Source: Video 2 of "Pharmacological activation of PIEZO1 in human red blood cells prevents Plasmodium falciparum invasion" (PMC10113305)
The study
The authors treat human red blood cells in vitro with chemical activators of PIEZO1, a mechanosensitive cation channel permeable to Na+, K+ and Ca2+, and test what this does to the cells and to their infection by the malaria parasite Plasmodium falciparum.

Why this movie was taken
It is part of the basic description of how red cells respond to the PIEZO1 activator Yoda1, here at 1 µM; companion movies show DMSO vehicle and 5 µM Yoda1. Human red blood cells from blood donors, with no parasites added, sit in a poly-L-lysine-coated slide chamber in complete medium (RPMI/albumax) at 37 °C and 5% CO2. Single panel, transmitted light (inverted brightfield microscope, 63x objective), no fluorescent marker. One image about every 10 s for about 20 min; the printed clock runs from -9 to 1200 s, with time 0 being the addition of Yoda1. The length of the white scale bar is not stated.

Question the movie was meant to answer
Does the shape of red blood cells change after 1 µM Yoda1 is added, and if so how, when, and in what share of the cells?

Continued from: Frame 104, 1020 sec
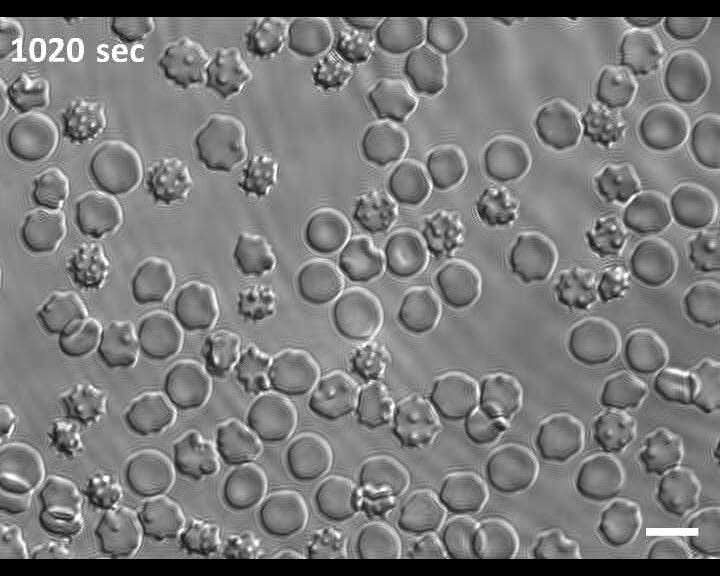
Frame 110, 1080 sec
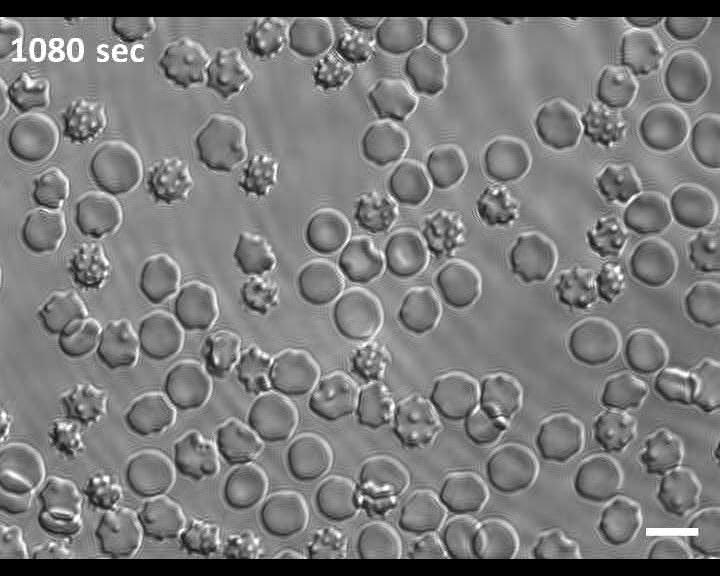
The red cells are now changing slowly: a little over half remain irregular or spiculated, baseline included, and most keep the stage they had at 1020 s. No cell makes a clear new conversion. The partly visible cell at the left edge presents a knobbier rim, but its rim was already uneven at 1010 s and the cell is slipping out of view, so this is mostly a change in which part is seen, not a late threshold crossing.

The angular cell at the top of the left-hand group narrows as it shifts toward its neighbour. Water loss could shrink it, but tilting on a weak attachment explains the combined movement and narrowing more simply. The loose echinocyte likewise moves up against the angular cell above it while keeping its knobs.

The central indented cell and the long-held scalloped cell do not progress to full spiculation, and many smooth discs persist, so fluxes in many cells are probably balanced or below threshold at 1 µM. The recovered right-hand cell remains smooth, and the cell just below the central echinocyte keeps only a few knobs, so their relaxation was not a passing focus effect. I see no lysis.

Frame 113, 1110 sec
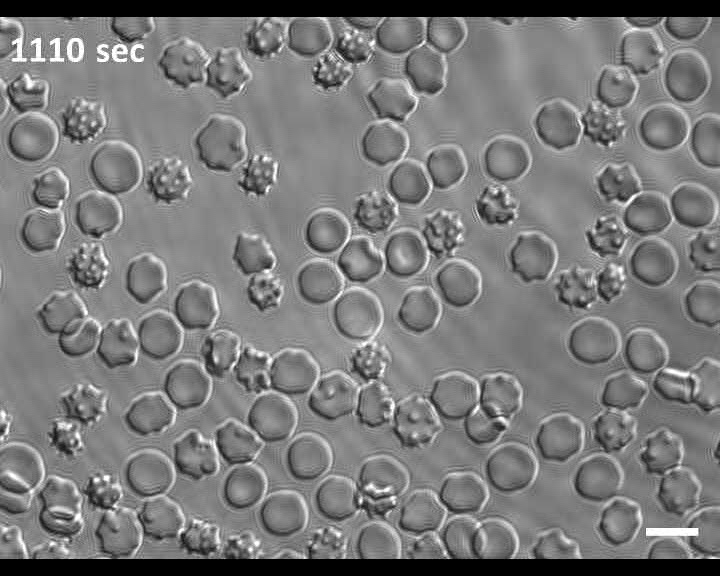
The red cells take no clear new step towards echinocytes in these 30 s: a little over half remain irregular or spiculated, baseline included. Established spicules persist, the long-held scalloped cell keeps its smooth face, and neighbouring discs stay smooth, consistent with a near-plateau late in the response to 1 µM, although fluxes are not measured.

What changes is attachment. The angular cell at the top of the left-hand group separates from its neighbour by about 1100 s and moves away, so their contact was weak. It stays narrow with a few blunt rim points, which makes brief tilting less likely as the explanation for its earlier narrowing; lasting tilt or modest water loss remain possible. The loose echinocyte shifts slightly under the angular cell without losing its knobs. The small lobed cell at upper left now shows a ridge across its face, most simply because it is turning, so I would not count it as progression.

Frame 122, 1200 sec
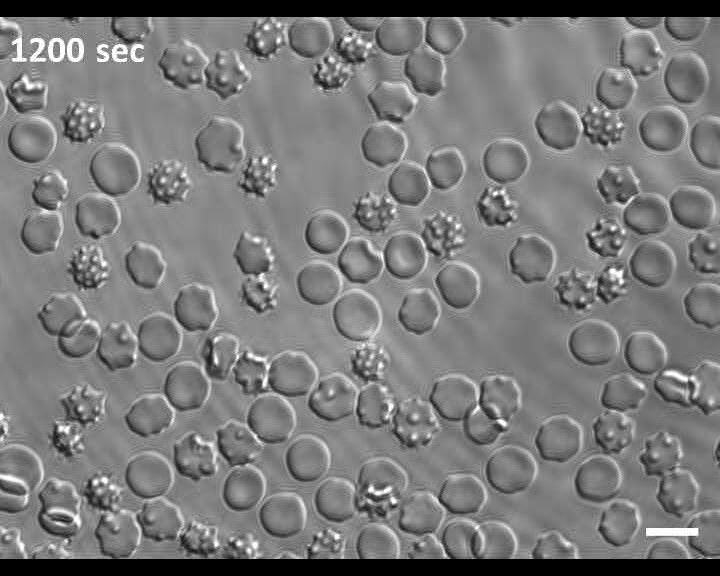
The red cells end the 20 min near a plateau: about three fifths are irregular or spiculated, baseline included, many only mildly, and about a quarter are fully spiculated. Partial responders make the remaining advances. The angular cell above the loose echinocyte gains knobs along one side, a disc in the left-hand group becomes more scalloped on its free rim, and the angular cell right of the lower-left lobed cell shows clearer surface bumps. None becomes a compact echinocyte.

Relaxation also continues. The cell just below the central echinocyte is now close to a disc with only a few fading bumps, and the upper-left pair is blunter still. The right-hand cell that was knobbed at 410 s ends as a smooth disc. Conversion can therefore be undone in some cells with Yoda1 presumably still present, whereas the oldest echinocytes keep their spicules.

The long-held scalloped cell and the indented central cell keep their stages, and smooth discs persist beside old echinocytes. This mixed endpoint fits cell-to-cell differences in Ca2+ entry, Ca2+ pumping or Gardos-driven water loss at 1 µM, though neither ions nor volume are measured. The narrow member of the right-hand echinocyte pair looks slightly broader with its spicules rearranged, favouring tilt over further shrinkage. I see no lysis.

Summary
Red cell shape depends on a balance between membrane area, the spectrin skeleton and cell volume. Yoda1 favours open PIEZO1. In other work, the Ca2+ that enters opens the Gardos channel, so KCl and water leave (PMC4456639). That could explain the shape change here, but ions and volume were not measured. At -9 s most cells were smooth discs, with a few already crenated. The first clear responder gained knobs by about 50 s. Others followed one at a time, typically scalloping at the rim, then bulging across the face and becoming compact, often within 30-50 s in the fast cells and over minutes in others. Of 98 cells followed, about 38 were irregular or spiculated at 410 s, 51 at 720 s and 61 at 1200 s; the fully spiculated share reached about a quarter by 720 s and then nearly plateaued. From about 600 s a few responders relaxed, while most advanced echinocytes kept their spicules. I saw no clear lysis.

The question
Yes: shape changes from disc to echinocyte, asynchronously and in only part of the population. Change begins within about 50-80 s, grows mainly until about 840 s and then slows. By 1200 s about three fifths of the cells are irregular or spiculated and about a quarter fully spiculated. These are estimates by eye and include the few cells abnormal at baseline; mild angular outlines could move the total by about ten percentage points. The frames at -9, 410, 720 and 1200 s show this best. The companion DMSO movie has a few irregular cells from early on but no wave of conversion, and at 5 µM most cells are spiculated by 70 s. Together these support a dose-dependent effect of Yoda1 rather than of flow or the coating.

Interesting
Some cells recover with Yoda1 presumably still present. A right-hand cell that was knobbed at 410 s is nearly smooth by about 840 s and stays so. The cell just below the central echinocyte loses most of its knobs between about 720 and 1200 s, while its neighbour gains them. I am confident of the smoothing, since it persists at matched focus, but not of its cause. Ca2+ extrusion or fading PIEZO1 or Gardos activity might outpace entry: in other work, Yoda1-induced hyperpolarisation is followed by repolarisation (PMC10365639). In the companion 10 µM movie most echinocytes are discs again by about 48 min. Track single cells with a Ca2+ dye, with and without pump inhibition.

Touching neighbours often differ completely, so thresholds seem to be cell-specific. I am confident of the difference, not of its source; in patch-clamp work only a fraction of red cells counted as Yoda1 responders (PMC12384225). Sort cells by density or age, then compare PIEZO1 currents, Gardos activity and response time.

Some cells stay partly changed: the scalloped cell right of the central cluster holds its stage to the end, and a central cell keeps one broad indentation from about 850 s. This could reflect balanced fluxes or a different shape pathway; I am fairly sure of the persistence. Measure volume, and repeat with a Gardos blocker or high external K+.

